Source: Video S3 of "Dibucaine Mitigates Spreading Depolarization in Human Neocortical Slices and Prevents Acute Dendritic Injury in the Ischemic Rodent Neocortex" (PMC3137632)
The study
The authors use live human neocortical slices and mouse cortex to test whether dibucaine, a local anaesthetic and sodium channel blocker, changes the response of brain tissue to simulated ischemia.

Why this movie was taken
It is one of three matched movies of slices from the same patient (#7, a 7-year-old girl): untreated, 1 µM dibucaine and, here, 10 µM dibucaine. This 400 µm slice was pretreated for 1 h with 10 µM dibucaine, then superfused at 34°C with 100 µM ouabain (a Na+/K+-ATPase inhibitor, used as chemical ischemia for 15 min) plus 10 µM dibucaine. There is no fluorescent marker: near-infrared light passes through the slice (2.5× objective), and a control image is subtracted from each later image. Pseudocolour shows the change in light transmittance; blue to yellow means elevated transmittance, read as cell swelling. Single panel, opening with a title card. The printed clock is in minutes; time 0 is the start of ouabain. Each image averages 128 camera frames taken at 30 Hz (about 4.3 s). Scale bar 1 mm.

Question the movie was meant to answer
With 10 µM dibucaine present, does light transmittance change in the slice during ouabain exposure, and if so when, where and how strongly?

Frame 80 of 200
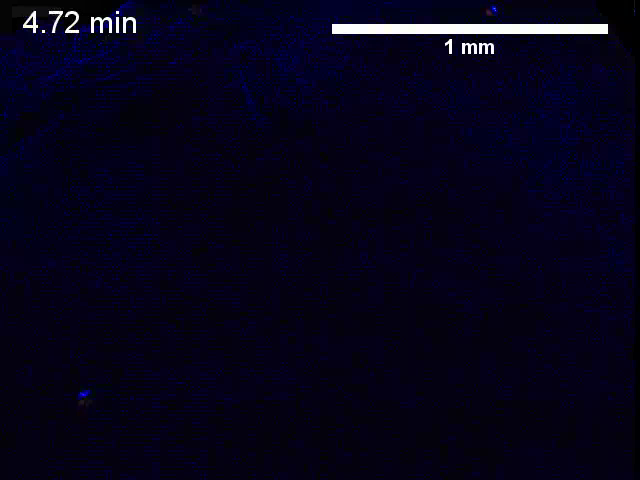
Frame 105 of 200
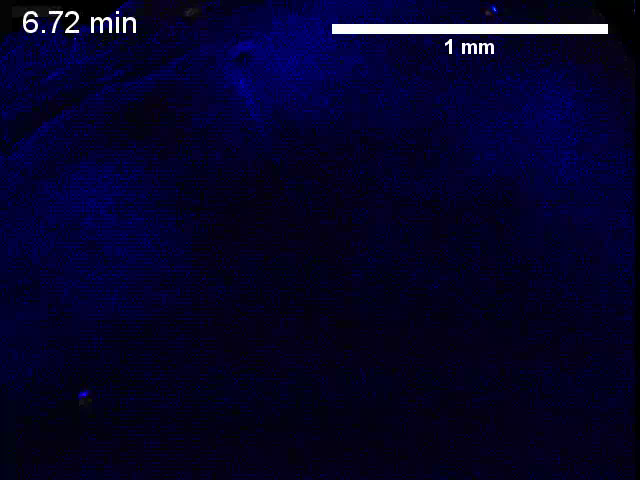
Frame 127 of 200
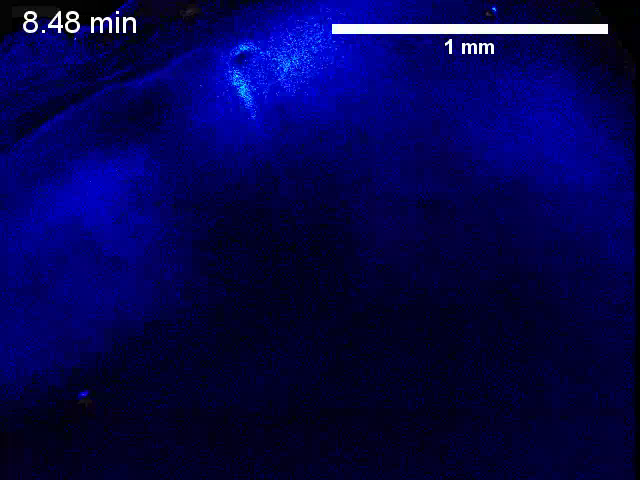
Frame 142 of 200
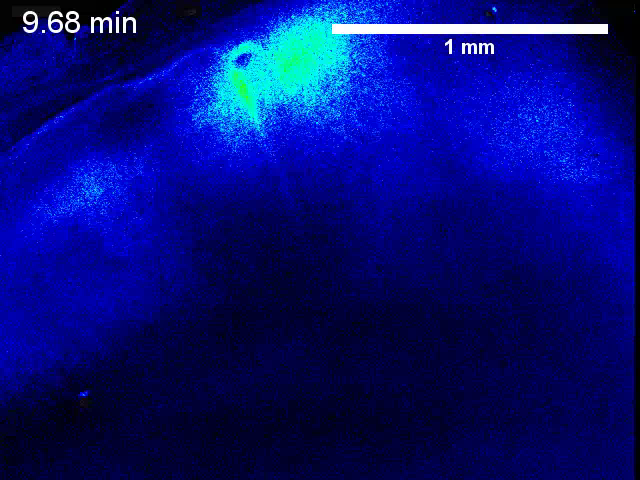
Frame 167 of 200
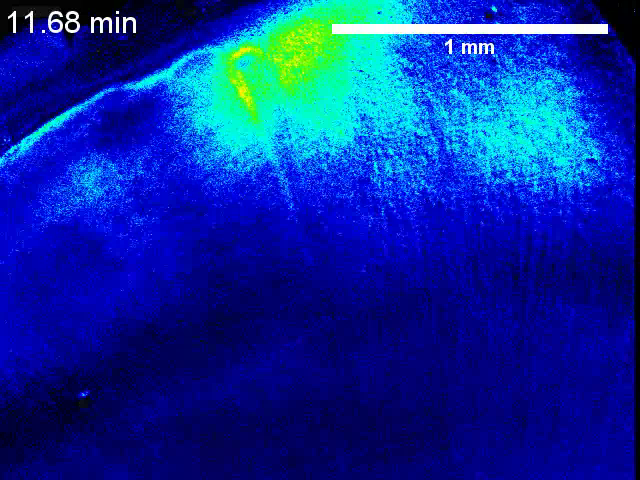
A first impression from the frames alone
Separate patches swell almost in place and steepen within about a minute of each other before they are joined. Seen: three diffuse patches are present by about 5.6 to 6.6 min. The middle one steepens from about 7.9 min, and the flanks gain bright grain at roughly 8.8 to 9.7 min, while tissue between them is still much weaker. The gap to the later-recruited flank fills only after about 10.6 min. Established knowledge: spreading depolarization usually invades gray matter as a front at millimetres per minute. Inference: with Na+ channels blocked, each patch may reach its own K+ or pump-loss threshold on a shared ouabain clock, so failure is multifocal and poorly coupled. If so, the drug would affect recruitment of neighbours as well as onset. Uneven ouabain penetration or slice health would look similar.

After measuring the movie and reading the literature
Drug-treated brain slice swells in separate fixed patches
In one human brain slice given 10 µM dibucaine and then ouabain, three patches of cortex swelled slowly, almost in place, with later swelling between them, while the untreated slice from the same patient swelled outward from one main site; one slice per dose cannot show that the drug is the cause.

What cannot be settled comes first. There is one slice per dose, no potential or potassium recording, and no perfusion direction. Whether dibucaine causes patchiness, or weakens coupling between neighbours, is untested here. One measurement speaks against weaker coupling: timing spread along the cortex relative to rise time is 0.46-0.61 at 10 µM and 0.42-1.17 untreated.

What is seen is solid. When the sodium-potassium pump is poisoned, grey matter normally fails as a travelling wave of swelling. In the untreated slice a deep arc lights first and swelling sweeps to the pia, each strongly responding place rising in a median of 0.76 min. In the 10 µM slice three patches stand above noise by 5.6 min and hold nearly the same positions until 11 min. The gap before the right patch is late on 7 of 7 parallel lines, by 1.0-1.4 min; the gap before the left patch is late on 5 of 7, more weakly. The same test finds no late gap on 14 untreated lines, and one on 7 of 7 lines at 1 µM. The lines overlap, so each slice counts once. Peak-normalised timing rules out a pure brightness effect, and drift is negligible over most of the field to frame 167.

The first reader's account needs three corrections. Acceleration peaks first in the middle (8.3 min, flanks 9.3 and 9.5), but half-rise comes first at the left. 'Steepen' overstates a median rise of 4.4 min. Only the right gap fills; the left gap stays weaker. The right gap also grew early at a rate like the patches, so some early separateness is amplitude, and it later filled from both sides, which resembles slow spread.

So the multifocal part is supported, and the poor coupling and threshold parts are inference. A slowed, multi-site version of an ordinary depolarization fits as well. The middle focus lies on a vessel-like streak, so access or tissue health may set the sites.

The paper shows the patches in Fig. 2A without comment and plots only onset and peak. It cites earlier work in which 10 µM dibucaine lowers the maximal slope of depolarization in rat hippocampus, so slow rises are expected. Multiple starting sites are documented in drug-free rat slices, 6 of 30. What remains is one human slice with slow, nearly fixed patches. Onset maps from the paper's 17 slices given ouabain and 10 µM dibucaine, beside matched controls, would show whether it is a rule.

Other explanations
1. Uneven ouabain or oxygen access, slice health, or different cortex in each slice sets patch position: about 45%, compatible with the description. For: the middle focus lies on a vessel-like streak. Against: 0 of 14 untreated lines are patchy, but that is a different slice.
2. Ordinary multi-site anoxic depolarization, as in drug-free rat slices, slowed by the drug: about 45%, overlapping with 1. For: PMC5736969, 6 of 30 slices multiple and 5 of 30 double-sided; lag/rise along the cortex unchanged. Against: no sharp colliding fronts seen.
3. One front entering from depth or outside the field: about 10%. For: half-rise is early at the left and right field edges. Against: 3 interior peaks fixed for over 5 min.
4. Display effect (raw subtraction not divided by control brightness, colour-map steps): about 10% for the early amplitude patches. Against: late gaps persist in peak-normalised timing. Limit: the index is not linear in ΔT/T, and later peaks delay half-rise.
5. Drift, focus or compression: under 5% in frames 91-167, though not verified at the middle focus after frame 150.

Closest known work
Nearest opened: PMC5736969 (passages), transmittance imaging of anoxic depolarization in rat barrel cortex. Same: several initiation sites in one slice that later meet (6 of 30, plus 5 of 30 double-sided). Differs: OGD, no drug, layer 4 start, propagating colliding fronts. Left as new: slow, nearly fixed patches with late gaps in one human slice under dibucaine.
PMC3819273 (passages): slow transmittance rise and slow depolarization in hypothalamus in OGD; slow then rapid phase with ouabain. Differs: region, no dibucaine.
PMC8094470 (passages): foci mapped across slices in OGD or hypo-osmotic medium.
PMC9410770, PMC10034194 (passages): nothing on dibucaine and multiple foci there.
PMC13607438 (not opened; abstract): multifocal initiation after seizures in vivo.
PMC3137632 (source, opened): cites Yamada et al. for a lower maximal slope with 10 µM dibucaine. Yamada, Douglas 2011 and White 2012 were not read and could already describe this; the search did not return them.

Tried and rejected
- Rank-one fraction as proof of a standing pattern: whole-field values favour it, but along-cortex lines do not (0.989 against 0.994 and 0.982), so it is no longer used as such.
- Apparent local speed (0.31 mm/min; 0.78 untreated; 1.21 at 1 µM): not dose-ordered, and the untreated value is far below the paper's 2.31, so the method is not reliable for speed.
- Automatic counting of half-rise minima over the whole field: many false minima at edges, even untreated.
- First profile script crashed on S2; fixed in a check.
- Registration at the middle focus failed after frame 150.
- Colour bar not calibrated to percent ΔT/T.
- Apparent dimming between overview sheets at 6.56 and 6.72 min is display scaling.

